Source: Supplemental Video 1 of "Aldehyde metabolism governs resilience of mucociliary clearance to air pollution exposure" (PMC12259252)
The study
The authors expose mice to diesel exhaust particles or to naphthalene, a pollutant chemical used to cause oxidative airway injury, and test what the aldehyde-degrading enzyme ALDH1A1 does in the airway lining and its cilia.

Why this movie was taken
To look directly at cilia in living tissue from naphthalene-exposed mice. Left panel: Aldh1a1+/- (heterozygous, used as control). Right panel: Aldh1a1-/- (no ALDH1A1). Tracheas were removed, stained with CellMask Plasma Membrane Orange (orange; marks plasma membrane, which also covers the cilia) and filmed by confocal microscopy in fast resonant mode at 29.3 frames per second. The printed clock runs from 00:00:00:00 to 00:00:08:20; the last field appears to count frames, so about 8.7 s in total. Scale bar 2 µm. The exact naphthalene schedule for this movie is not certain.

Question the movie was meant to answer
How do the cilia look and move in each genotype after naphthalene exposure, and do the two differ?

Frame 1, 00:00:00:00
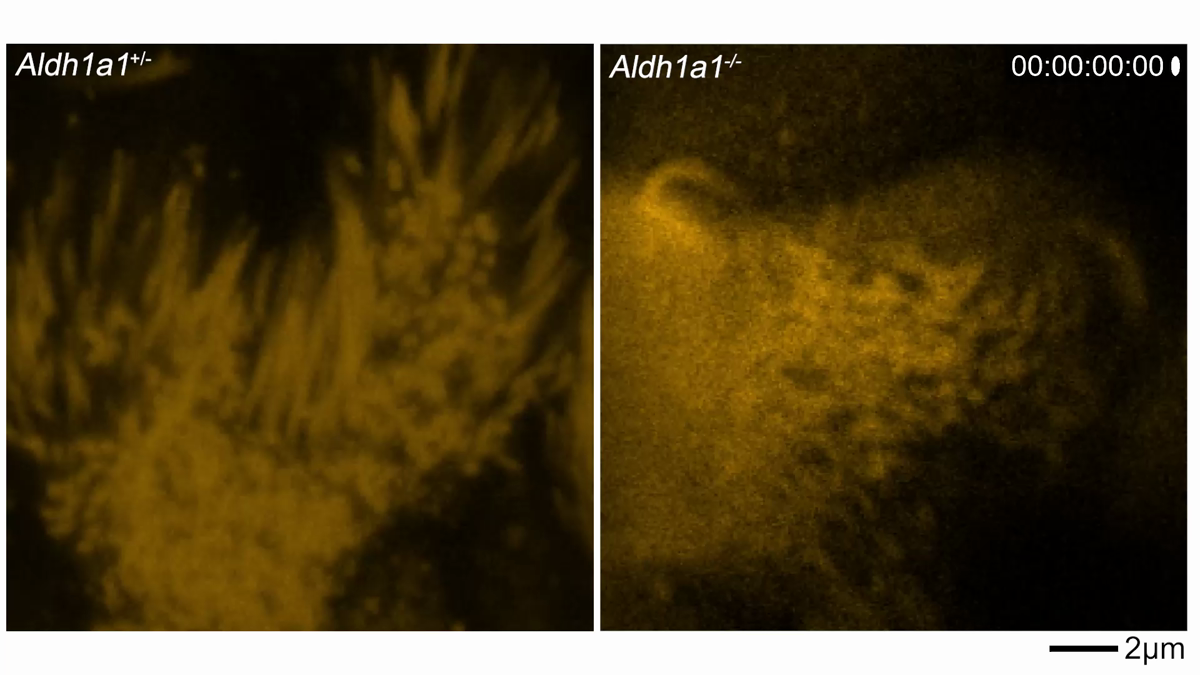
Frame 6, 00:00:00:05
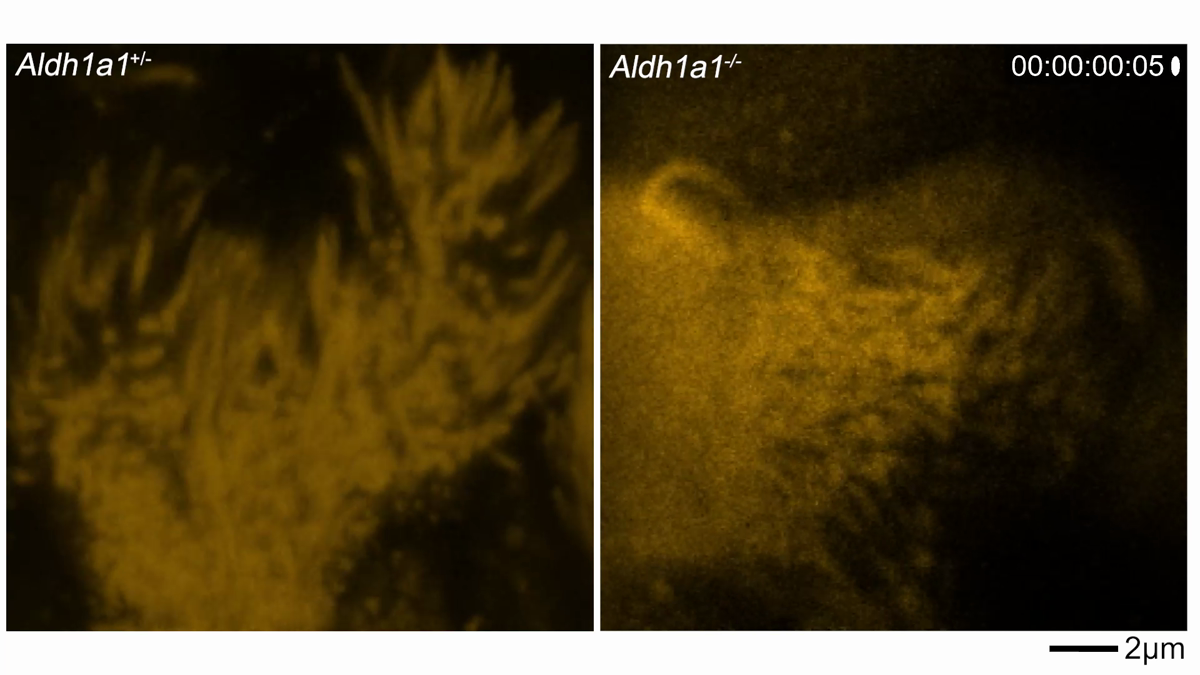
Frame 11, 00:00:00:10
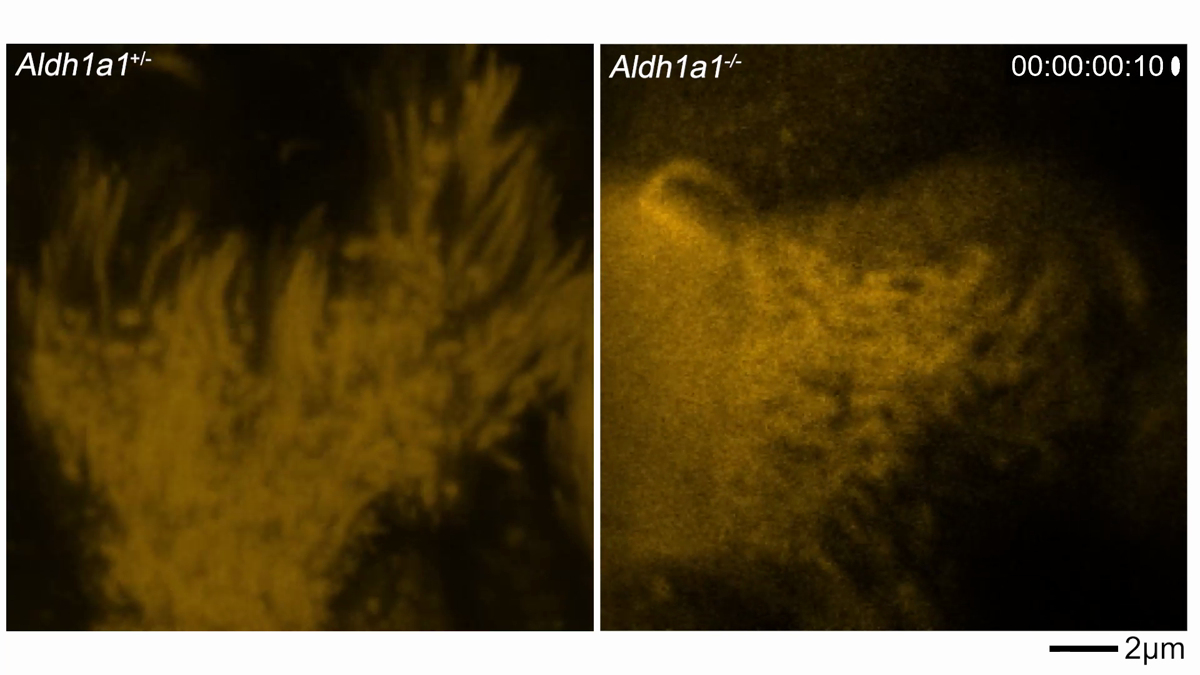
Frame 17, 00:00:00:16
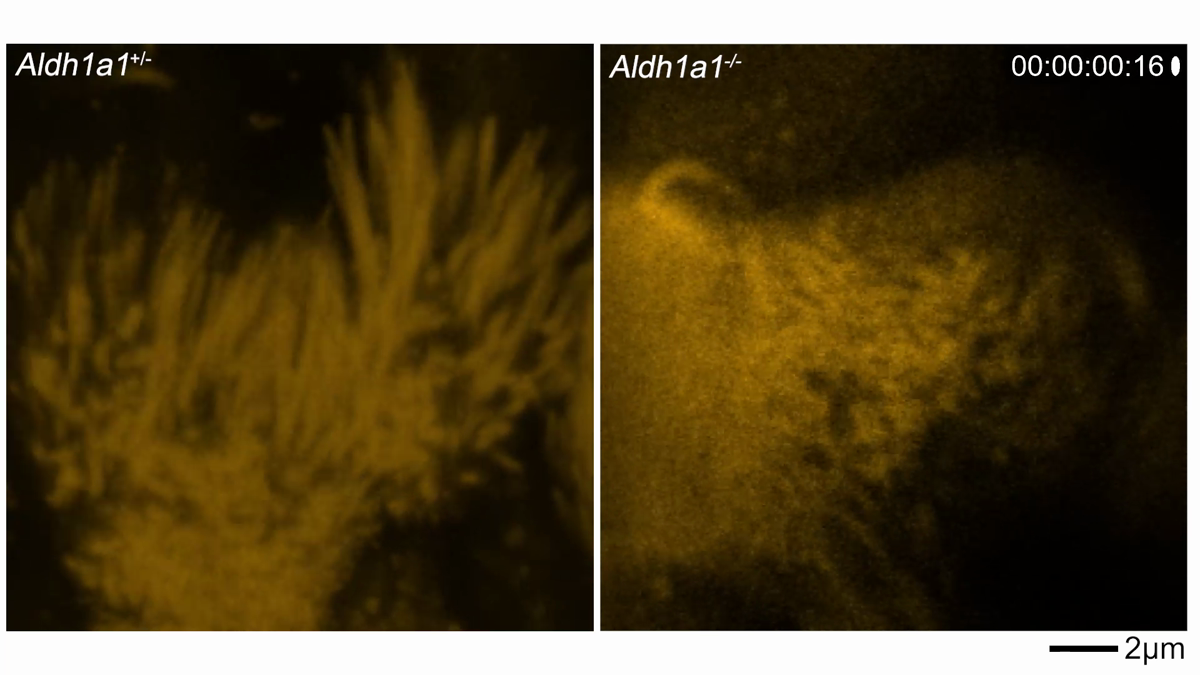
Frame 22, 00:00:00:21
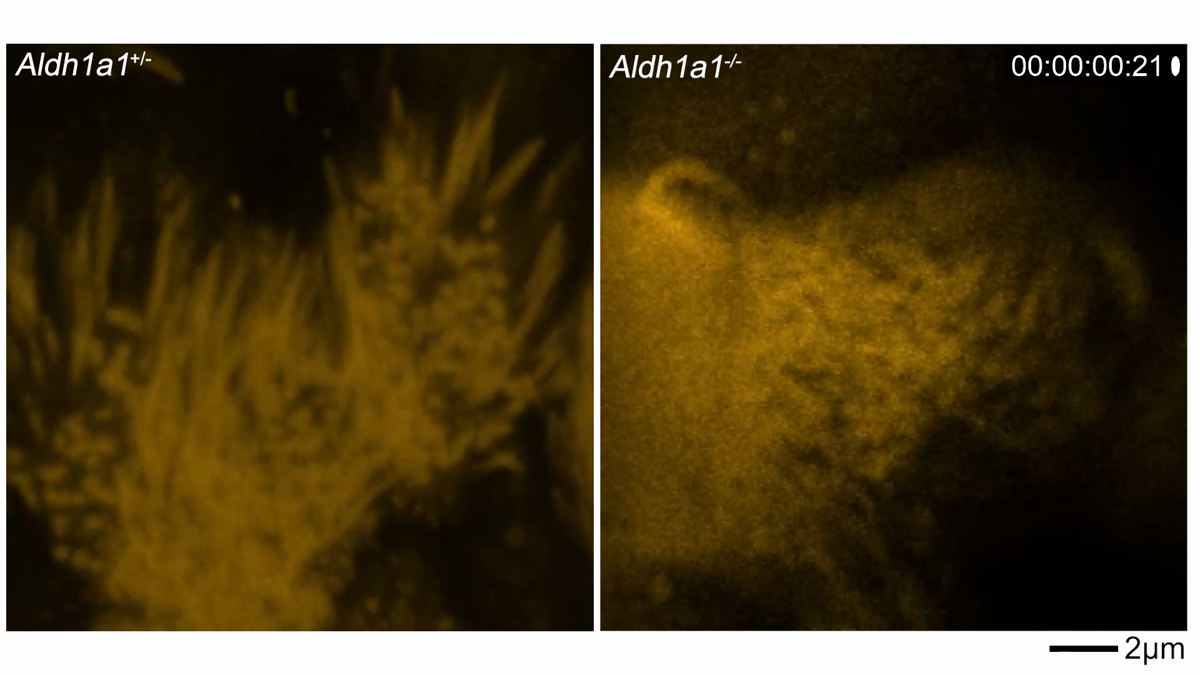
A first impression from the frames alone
Slow beating looks like long waits between quick strokes in both genotypes, not a uniformly slowed stroke. Seen: in the kymograph, the slow control tuft has a sawtooth cycle. Shafts enter the line within a few frames, then retreat along a curve lasting roughly 10-15 frames of a ~20-frame cycle. The knockout prong also stays out for many frames, then snaps back in about 0.15 s of a ~0.86 s cycle. Established: airway cilia normally have unequal effective and recovery strokes, and a rest phase can lengthen when beating slows. Inference: the low rate may come mainly from a prolonged rest or a failure to start the next stroke, with dynein still able to drive quick movement. That would point to control of the switch (ATP, calcium, pH, mechanosensing or load) rather than to slowed motors in general, and the control tissue would share it. One line through a thin section may exaggerate the asymmetry.

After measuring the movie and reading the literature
Slow cilia: long waits not shown
Slow-beating control cilia in this movie are not clearly explained by long waits between quick strokes, since both a plain stretch of the whole beat and a beat slowed only by waiting fit poorly, while one tracked knockout process returns faster than it goes out but rarely waits for long.

The decisive test, single cilia tracked in profile at high speed, cannot be run on this movie. The tests that could be run do not support the proposed shared mechanism, and one came out against my own first reading.

The claim was that slow airway cilia of both genotypes wait long and then stroke quickly. In the control tuft the kymograph sawtooth is real on its line, but its sense changes as the line moves across the tuft, and 11 of 12 horizontal lines show little asymmetry. Shafts turn into dots as cilia tilt through the optical section, so one line exaggerates the effect.

To look for waiting itself I slowed the faster tufts of the same field artificially, with no hold or with holds of 2 to 14 frames in a 22-frame cycle. Pure stretching fails: at one-frame lag none of 87 slow-tuft blocks is that free of quiet steps, and at three-frame lag only 4 to 14 are. A cycle whose extra time is nearly all waiting also fails: in-step holds of 14 frames have more quiet steps than 86 of 87 blocks, or 87 of 87 at the longer lag. Short holds of roughly 2 to 6 frames fit if cilia in a block wait together; 8 to 14 fit if they are staggered. The control cycle is therefore probably mixed. Quiet steps may be rest, turning points or out-of-plane movement; these were not separated.

In the knockout I could follow one prong in one field. Of nine visits, seven gave clean traces. The return took 2-4 frames and was faster than the outward movement in 7 of 7, so the quick return stands. Three of those returns include a double step caused by an apparently missing frame; the other four remain fast. A long outer plateau was seen in only 1 of 7, and a slow outward creep in 2 of 7. Two processes overlap near frame 188. 'Stays out, then snaps back' thus describes a minority of visits.

The paper reports reduced or absent beating and atypical waves in the knockout but, in the text read and Figures 3-6, no stroke phases (supplement text). Its other movies show beads only. Figure 4 shows short, disordered knockout cilia in culture, so tangling is an ordinary rival.

The nearest opened work, PMC11312401, already shows slow mouse tracheal cilia with both longer intervals and a longer effective stroke, recovery unchanged. What remains new is only the setting. No cause was tested and one field per genotype permits no genotype claim.

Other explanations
A. Rest accounts for nearly all slowing (first reader). For: excess quiet steps in slow tufts; staggered 8-14 frame holds reach the real medians. Against: in-step 14-frame hold has more quiet steps than 86-87 of 87 blocks; staggered 14-frame hold than 69-77 of 87. About 15% HET, 20% KO.
B. Pure uniform slowing in HET. For: ACF half-time/period similar across tufts (but it cannot separate models). Against: 0 of 87 blocks at lag 1, 4-14 of 87 at lag 3. About 10-15%.
C. Optical section creates apparent holds. For: shafts become dots; skew sign changes; two KO traces near frame 188. Against: KO tip visible through each outer plateau. About 40% as a major contributor.
D. Ordinary unequal strokes plus turning points, no special rest. For: return faster in 7 of 7 KO visits; plateaus 2-5 frames in 6 of 7. Against: 9-frame plateau at 39-47 in 1 of 7. About 50% KO.
E. Missing frames create quick strokes. Against: 4 of 7 returns contain no double step and remain fast. About 5%; it inflates the other 3.
F. Steric tangling of short, disordered KO cilia (Figure 4E-G, a check, culture). Compatible with creeping and holding; untested here.

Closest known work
PMC11312401 (opened by passage) is nearest. Isolated mouse tracheal cilia, 250 fps: at pH 7.0 about 3 Hz with mean interval 234 ms (112-584 ms), 31 ms at pH 8; recovery stroke constant at 37-40 ms; effective stroke lengthens from 36-44 to 136 ms. Same: slow mouse tracheal cilia, unequal strokes, intervals; notably both a stroke and the interval lengthen, a mixed cycle. Differs: demembranated, pH imposed, no naphthalene or ALDH1A1. What is left as new: only the setting (intact naphthalene-exposed tissue, one field per genotype), not the mechanism.
PMC3555703 (opened by passage): ependymal stroke paths, no rest test in passages read.
PMC3626944 (abstract only): acetaldehyde lowers respiratory beat frequency. PMC6197291 (abstract only): asymmetric beat of single tracheal cilia. PMC8008965 (abstract only): nNOS and mouse tracheal beat frequency.

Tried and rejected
My first conclusion (control is mostly a uniform stretch, 60-75%) is withdrawn: the hold titration rejects a pure stretch, and the lag-1 figure 0.30-0.32 in a check already lay between stretch (0.11) and hold (0.64). My statement that double steps were excluded from KO events was wrong; so was 'outward equally fast', since return was faster in 7 of 7. Linear interpolation in a check smooths lag 1; replaced by cubic interpolation in a check. Optical flow unreliable with overlapping shafts; used only for double-step timing. ACF scaling cannot separate the models. KO upper-left and middle blocks only 2-4x noise, not used. Scale-bar detection failed, so px/frame. KO alternation of fast and creeping visits dropped because two processes overlap. Not possible here: single-cilium profile tracking at over 200 fps, needed to define effective, recovery and rest phases.

